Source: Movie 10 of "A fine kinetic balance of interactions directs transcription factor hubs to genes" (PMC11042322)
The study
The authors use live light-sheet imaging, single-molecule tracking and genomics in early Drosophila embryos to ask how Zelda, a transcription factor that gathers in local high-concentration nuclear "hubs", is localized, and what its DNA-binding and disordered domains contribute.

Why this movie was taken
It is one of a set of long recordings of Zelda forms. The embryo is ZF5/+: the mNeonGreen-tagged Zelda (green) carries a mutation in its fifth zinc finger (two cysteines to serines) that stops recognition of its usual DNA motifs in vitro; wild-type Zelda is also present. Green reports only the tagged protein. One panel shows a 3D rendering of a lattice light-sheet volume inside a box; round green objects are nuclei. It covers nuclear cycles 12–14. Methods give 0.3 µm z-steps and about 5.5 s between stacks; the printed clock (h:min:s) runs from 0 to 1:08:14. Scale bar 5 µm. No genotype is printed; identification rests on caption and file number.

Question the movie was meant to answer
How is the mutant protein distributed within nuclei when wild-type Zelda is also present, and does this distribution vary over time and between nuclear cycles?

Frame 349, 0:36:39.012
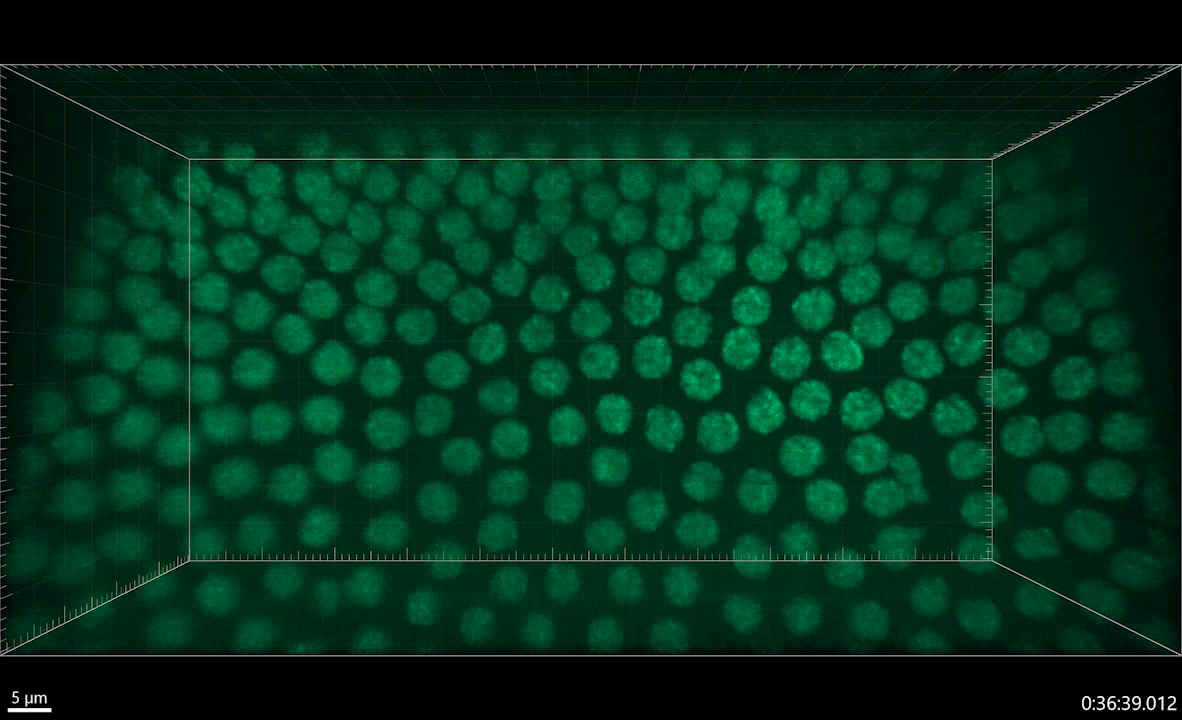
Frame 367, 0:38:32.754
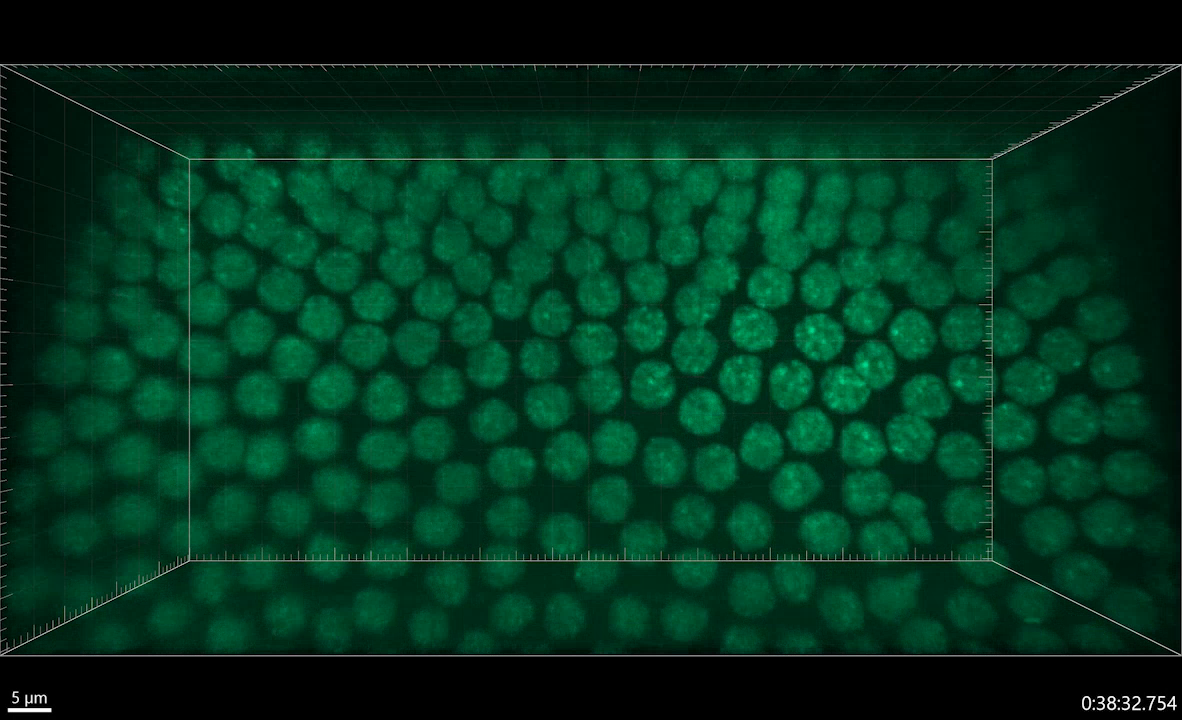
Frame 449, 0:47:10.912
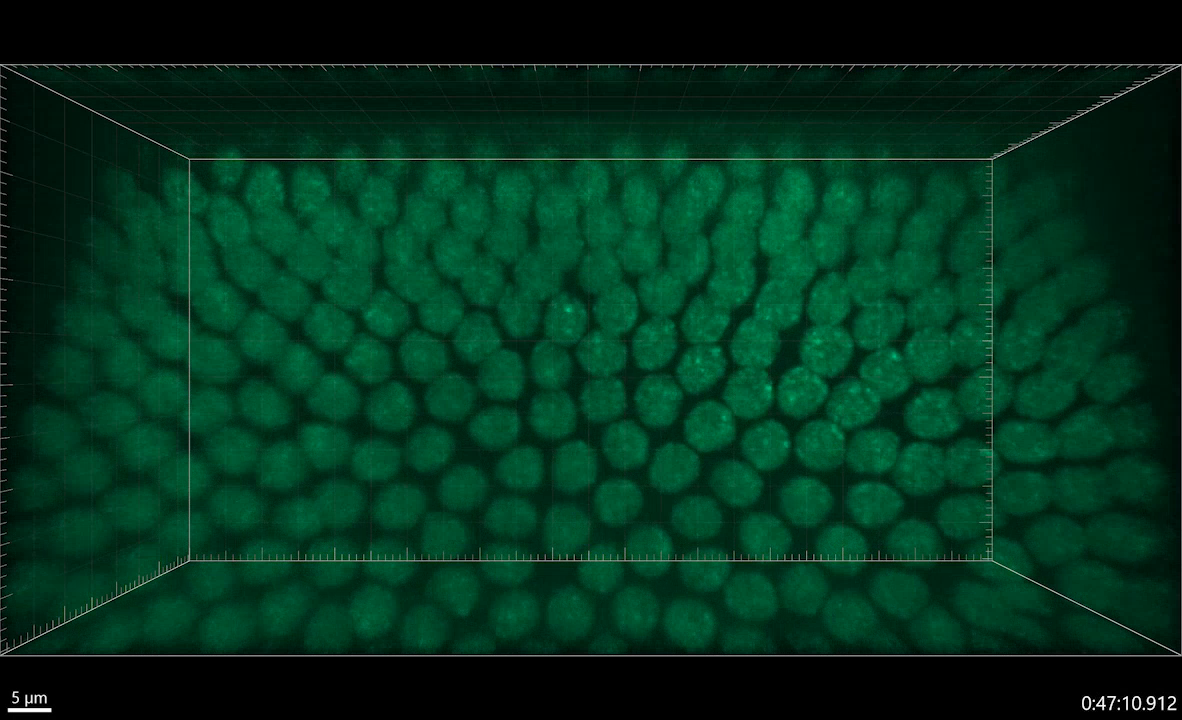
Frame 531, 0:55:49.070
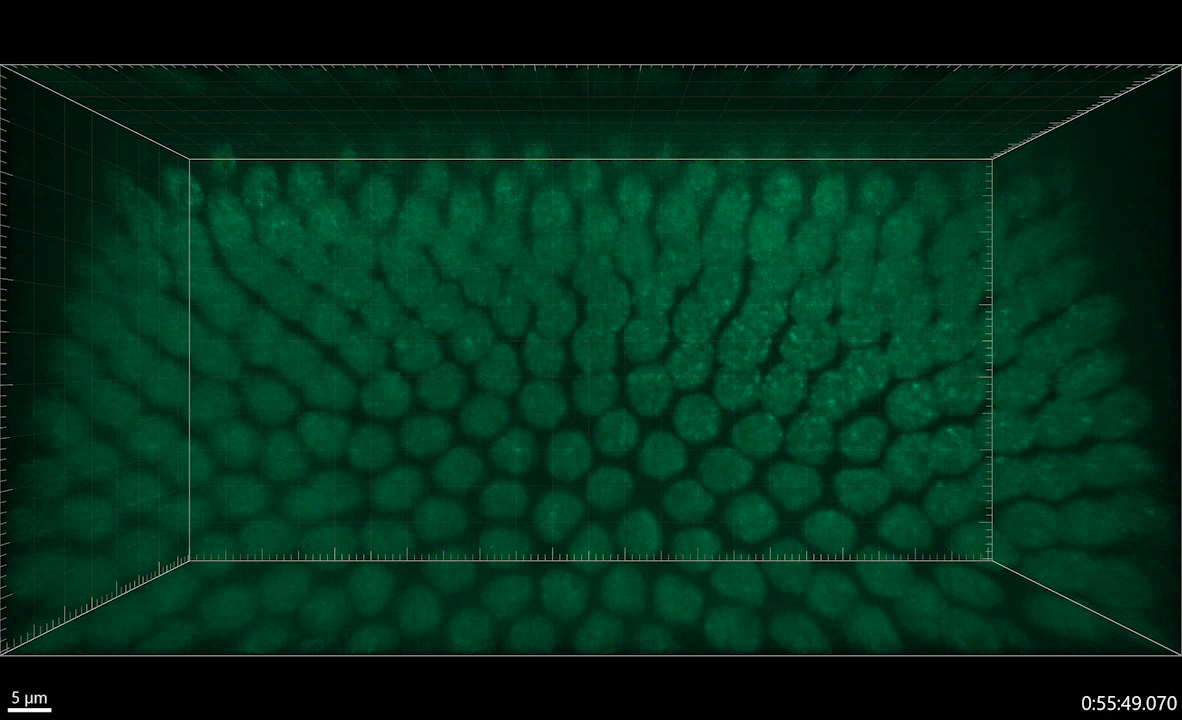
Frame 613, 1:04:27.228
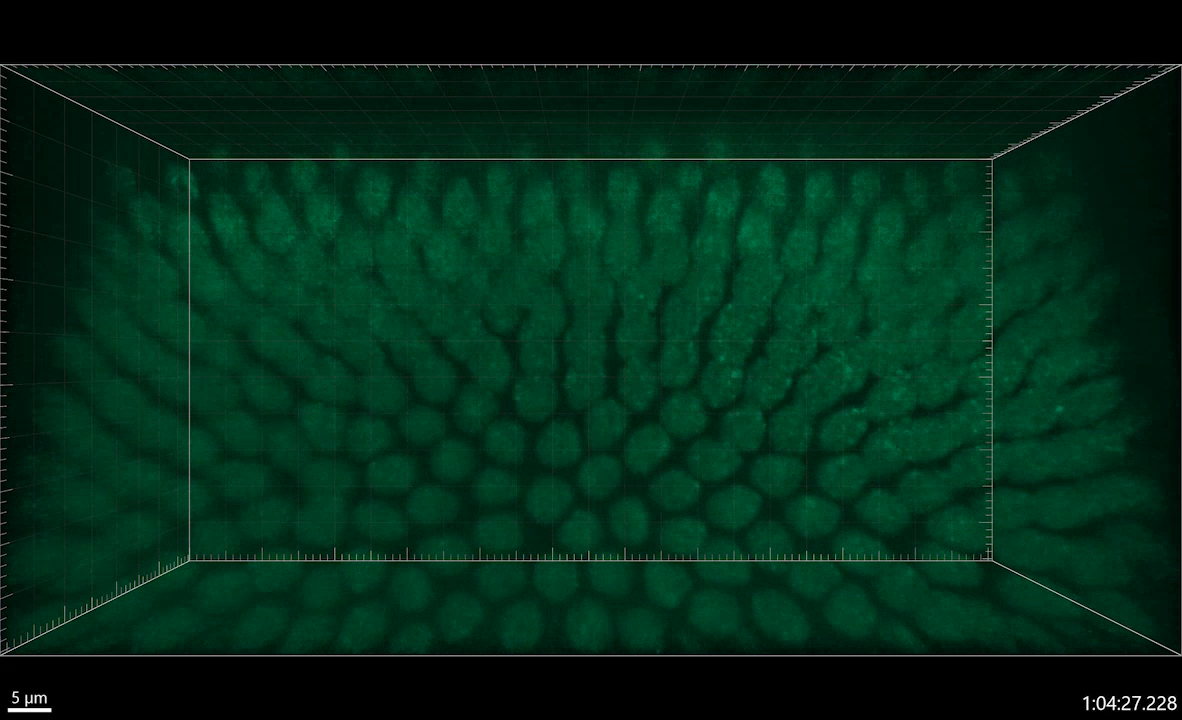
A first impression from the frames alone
One locus in a single cycle-14 nucleus gathers the mutant again and again for about ten minutes. Seen: a focus flickers at nearly the same intranuclear place from about frame 405 to 495 and is often that nucleus's brightest spot, with flares near frames 463 and 490 and weaker later flares near the same position. Most other foci change within about 12 seconds. Inference: a protein with a disabled DNA-binding finger can be repeatedly recruited to a stable site. That site could be a gene cluster, compact chromatin such as a satellite block, or a nuclear body such as the histone locus body. It is unexplained why one nucleus stands out when all should share the genome.

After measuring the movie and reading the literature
One nuclear spot keeps refilling for ten minutes
In one of 65 fly embryo nuclei measured, a DNA-binding-impaired version of the gene activator Zelda stayed or returned at one place for over nine minutes while most other spots there did not return, but weaker sites of the same sort occur with normal Zelda, and the cause was not tested.

Zelda gathers in nuclear hubs that usually come and go within seconds to a minute or two. This embryo carries a tagged Zelda with a broken fifth zinc finger, plus untagged wild-type Zelda. The first reader saw a spot that kept returning in one cycle-14 nucleus.

Three decisive tests cannot be run on these files: tracking in 3D, labelling the locus, and viewing wild-type Zelda in another colour. There is also only one ZF5/+ cycle-14 movie. Cause and mechanism are therefore untested.

The spot itself is real, in 1 of 65 nuclei. Over 9.5 minutes it is the nucleus's brightest interior focus in 85% of samples; the median nucleus scores 30%. Choosing the site in the first half and scoring it only in the second gives 78%, against a median of 13%. Other foci in that nucleus rarely return. Its flicker does not follow the sharpness of neighbouring nuclei, and it fades for up to about 50 seconds. It is mostly on, so 'a favoured site of fluctuating strength' fits better than separate flares.

Several measurements narrow the claim. Two other nuclei of the 65 reach 50% in the held-out test. In the wild-type movie 4 of 76 and 4 of 77 do, one being a steady debris-like particle; in homozygous mutants 3 of 89 and 2 of 87 do. A favoured site is thus not particular to the mutant, though the target has the highest contrast of those measured in the long recordings. A debris-like particle also shows brief dips, so part of the flicker could be measurement.

The best explanation, at 55%, is a chromosomal site often visited by Zelda hubs, with the mutant carried in by wild-type Zelda and partners. A nuclear body is possible, but comparably sharp neighbours show no such focus, and histone locus bodies should be in all nuclei. An attached particle is less likely but not excluded. Against the leading view, heterozygous mutant protein has low genomic association in bulk.

The source paper covers the principle. Its Fig. 5C traces repeated hub visits to Antp over 12 minutes in single nuclei, with wild-type and homozygous mutant Zelda. Its lifetime plots include ZF5/+ but end near two minutes. Earlier work found highly variable hub persistence. What remains is one strong unlabelled site in a ZF5/+ nucleus, and the unanswered question of why one nucleus stands out. This is a well-measured case of a known behaviour, of modest interest.

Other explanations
1) Histone locus body, satellite block or other nuclear body: 0.2. For: dominant focus beside a darker zone in the time average. Against: HLBs are stable, two per nucleus, and form RNAPII clusters without Zelda (PMC10415302); the 13 other sharp nuclei score at most 37%. Depth could still hide some; untested. 2) Particle or inclusion on or in the nucleus: 0.15. For: brightest object; moves with the nucleus as an attached particle would. Against: a debris-like particle in media-7 scores 100%, CV 0.22 with isolated dips; the site has CV 0.33 and a 50 s gap. The difference is modest, from one particle in another movie. 3) Unrelated foci passing one projected place: 0.05. Against: 78% held-out against a median of 13%. 4) Focus, bleaching, compression or rendering artefact: 0.03. Against: neighbours' sharpness does not follow it. 5) Mutation-specific retargeting, as to GAF-type sites: 0.02. Against: similar proportion of sites in wild type; heterozygous ZF5 does not localize to the upregulated targets.

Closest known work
Nearest: PMC11042322, the source (opened), Fig. 5C: hubs return to Antp over 12 min in single nuclei, median visits about 12 s (ZLD) and 17 s (ZF5), 0.2 and 0.5 visits/min. Same: repeated return to a place in one nucleus. New here: an unlabelled site in a ZF5/+ nucleus, on in 38/46 samples, with large variation between nuclei (1 of 65). PMC6307861 (opened, passages): wild-type Zelda hubs persist for 'highly variable amounts of time'. PMC6281682 (opened, passages): Zelda hubs of diverse sizes and lifetimes. PMC10415302 (opened, passages): mostly unstable Zelda clusters; stable HLBs distinct. PMC12026892 and PMC13651869 (abstracts only): Dorsal hub properties depend on gene or on motif number.

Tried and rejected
A fixed-disk analysis ranked a rim-located nucleus above the target (80% against 72%); repeated with interior masks. Fields including box lines and ticks gave false scores up to 100%; repeated with cropped fields (21). Periodicity: autocorrelation 0.34 at 13 s, then -0.34 to 0.19, no clear rhythm (7). 'Only one nucleus' rejected: 3/65 reach 50% held out. 'Mutant-specific' rejected: wild-type movie has 4/76-4/77, including debris. Some high scorers in media-7 and media-8 look diffuse by eye (21, 25). Media-6 favours longer recurrence in ZF5 (median 0.33-0.35 against 0.24) but has 8-14 nuclei per window and one embryo each, so no genotype claim. Searches on GAF foci and HLB imaging found no direct test of Zelda there (30, 31, 36, 37).

